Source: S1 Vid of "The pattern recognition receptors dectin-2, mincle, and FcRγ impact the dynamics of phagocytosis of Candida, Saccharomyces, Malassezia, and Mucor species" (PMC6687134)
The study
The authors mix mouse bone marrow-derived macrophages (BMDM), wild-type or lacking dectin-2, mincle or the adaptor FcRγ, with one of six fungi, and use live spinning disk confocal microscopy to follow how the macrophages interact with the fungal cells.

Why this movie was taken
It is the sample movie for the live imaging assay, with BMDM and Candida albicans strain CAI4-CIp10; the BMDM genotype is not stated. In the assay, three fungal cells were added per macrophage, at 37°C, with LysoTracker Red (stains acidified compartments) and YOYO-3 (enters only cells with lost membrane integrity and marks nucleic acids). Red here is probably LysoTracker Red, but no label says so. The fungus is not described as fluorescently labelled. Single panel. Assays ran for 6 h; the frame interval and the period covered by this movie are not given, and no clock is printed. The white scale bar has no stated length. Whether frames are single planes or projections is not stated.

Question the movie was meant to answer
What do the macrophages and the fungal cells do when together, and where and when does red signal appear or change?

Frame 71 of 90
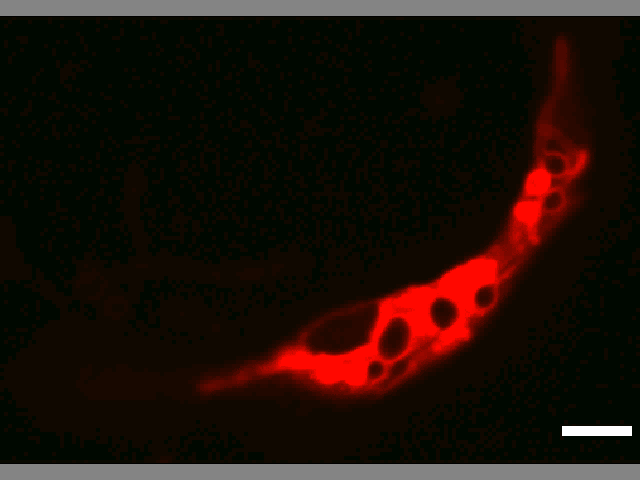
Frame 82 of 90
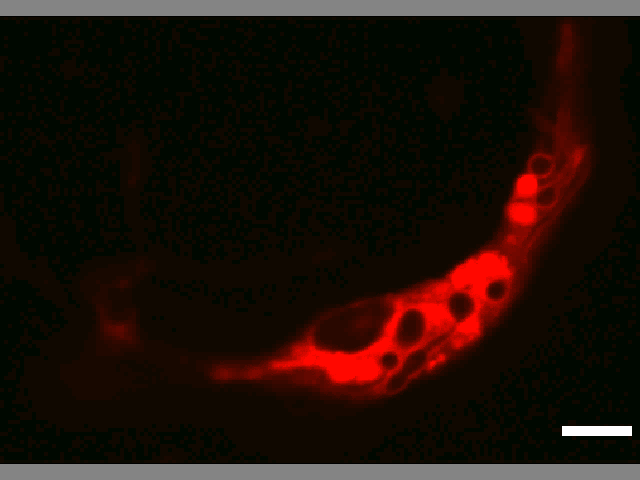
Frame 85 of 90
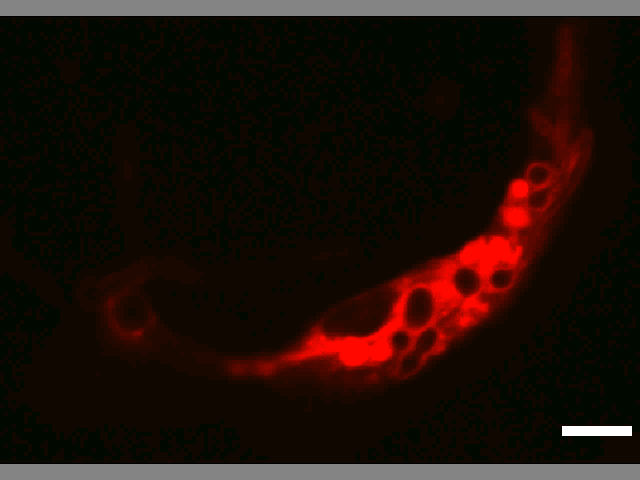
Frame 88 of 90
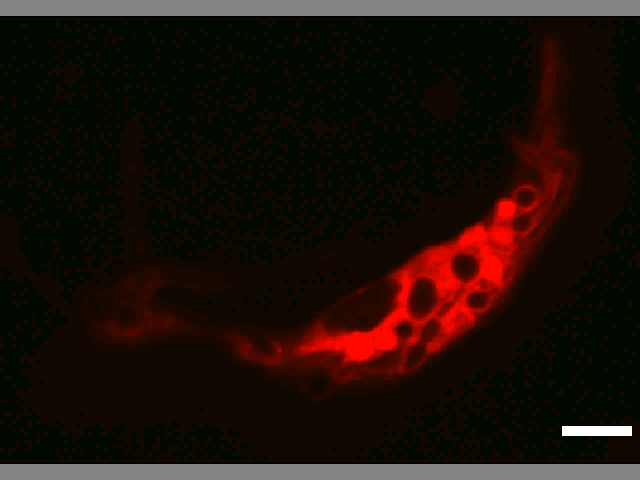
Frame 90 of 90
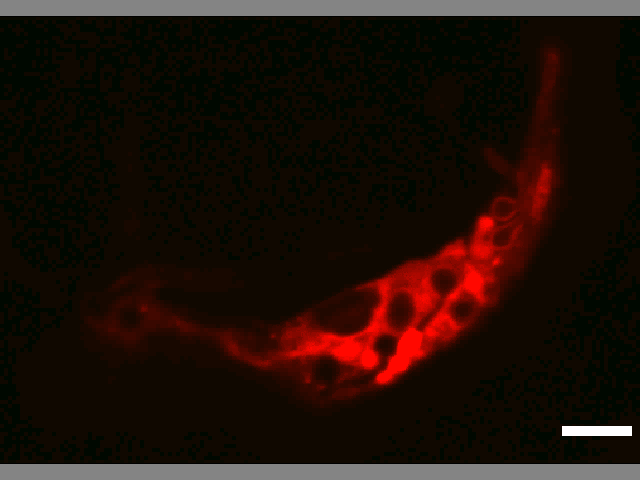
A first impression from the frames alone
Acid signal decorates the capture site before the ring looks complete, and the link forms abruptly. Seen: the strand lengthens only slowly over many earlier frames. The yeast has no bright cup at 79, acid signal partly surrounds it at 82, a ring is present at 85, and a nearly continuous link is seen by 90. Established: endolysosomes can contact nascent phagosomes early in bead-fed macrophages (PMC7360967), while phagosomes left open around long hyphae fail to retain acid dye (PMC5897098). Inference: lysosomes may be sent to the unfinished cup, perhaps to supply membrane or seal around the protruding hypha.

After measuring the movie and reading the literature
Acid dye lights one side of a yeast
In one event at the end of one movie, red acid-dye signal appears as a crescent on one side of a hypha-bearing yeast and extends all round it, unevenly, about five frames later, but nothing in the movie shows whether the pocket was still open when the signal came.

This report rests on one event, and its key claim cannot be tested here: nothing in the file shows whether the pocket was open when acid signal arrived. In 2 of 2 other ring onsets in the same movie the signal is all-round from the first visible frame.

What is seen: a yeast body in a hypha-bearing Candida clump has only a weak rim until frame 79. Red is securely above that rim from frame 81, on one side. It forms a C at 82-84 and reaches all round by 86; peak red rises from 24-31 to 110 and the bright share of the circumference from 0 to 1. A faint bridge to the macrophage is detected from frame 82 and strengthens to 90, so the link is gradual, not abrupt. The bright strand does not reach out to the yeast; it shortens from about frame 78 while the ring forms. A faint lobe of the cell, already lying beside the yeast, largely disappears by 83.

What counts against a clean closing cup: the finished ring stays lopsided, its weakest side at 0.16-0.45 of its strongest, against 0.61-1.00 for the two other yeasts. Contrast of the neighbouring hypha drops at frame 85, just when the ring looks complete, so focus may help complete it. Rings elsewhere vanish at frame 39 and return at 40. The crescent at 81-84 comes before the contrast drop and is harder to dismiss.

The most economical account is ordinary wrapping of one yeast body by a process that carries acid vesicles (inference, about 55%). A closed or tilted phagosome whose vesicles arrive first from the cell side is the main rival (25%). Targeted delivery to an unsealed cup is possible (12%), but unsupported by any label.

The source paper does not describe the event. It times dye from completed engulfment, and about 40% of wild-type C. albicans events fall at 0-5 min. All main figures and S1 Fig were opened; none shows it. The nearest paper, PMC5897098, shows open Candida phagosomes with LAMP1 and Rab7 but no acid dye concentrated inside; lysosomes reaching nascent bead phagosomes in BMDM are also published, as is partial engulfment. What remains new is a single uncontrolled time course. A membrane label, a late impermeant wall stain and z-stacks would decide it.

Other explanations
1. A closed or sinking phagosome, or a tilted section, with vesicles reaching it first from the cell side; 25%. For: this lab's assays score dye after engulfment; yeast blurred at 80; local contrast drop at 85 and uneven final ring. Against: the faint bridge is first detected at 82, after the signal starts, so no earlier engulfment is visible; but a bridge below one display step or off-plane would be missed.
2. Targeted lysosome delivery to an unsealed cup, supplying membrane or sealing round the hypha (first reader); 12%. For: one-sided onset. Against: 0 of 2 other onsets repeat it, no arriving vesicles resolved, no openness test; an acid dye never concentrated inside open Candida phagosomes, though dye in neighbouring lysosomes would still be allowed.
3. Ring from another cell or a membrane fold; under 5%. For: no cell-border label, and signal at 81 precedes any detectable bridge. Against: the bridge then strengthens to this cell's strand.
4. Pure display, focus or drift artefact; about 3%. For: a local contrast drop at 85, ring loss at 39. Against: hypha contrast and position are steady at 79-83 while the peak rises from 24 to 99.

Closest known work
Nearest: PMC5897098 (opened by passages). Macrophages hold Candida hyphae in open tubular phagosomes carrying LAMP1 and Rab7 behind an actin cuff; acid dye never concentrated inside. Same: hypha-bearing Candida, lysosomal material at a pocket. Differs: openness shown there, not here. Left as new: only one live time course of dye going from one-sided to all-round on a yeast body.
PMC7360967 (opened by passages): in BMDM, LysoTracker-marked lysosomes come close to IgG beads on average 81 s after the calcium signal and promote uptake. Differs: beads, Fc receptors, functional tests.
PMC4324242 (opened by passages): same lab and parental strain; live LysoTracker timing after engulfment, actin cuffs at hyphal entry.
PMC3430864 (opened by passages): live partial engulfment, yeast body inside and hypha exposed, LysoTracker present; no dye sequence in the passages read.
PMC3305454 (opened by passages): engulfment timing with LysoTracker; no pre-closure dye in the passages read.
PMC8053999 (opened by passages): hyphal folding; no LysoTracker passage found.
PMC6978423 (search abstract only): lysosomal membrane needed for pseudopods and phagosomes round large particles.

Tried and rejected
Mass balance between fading lobe and brightening yeast: uninformative, with rising background and 8-count steps (fungus box 149 to 293 thousand counts, lobe box 249 to 204, frames 78 to 90). The ring fit failed at 82-83, where the opening is wide; a second, searched fit also drifted at 82-84, so neither is used there. The first fit found 0.58 of angles above half of a very weak peak at 78 and 1.00 at 79, noise of a one-step rim, so that index is unusable before 81. Strand tip at 89-90 unreliable because the link merges. Small landmark particle too faint for focus; the upper hypha was used instead, with noisy width. The third yeast at the frame edge gives no onset. No speeds: no frame interval. First script failed on a missing module.

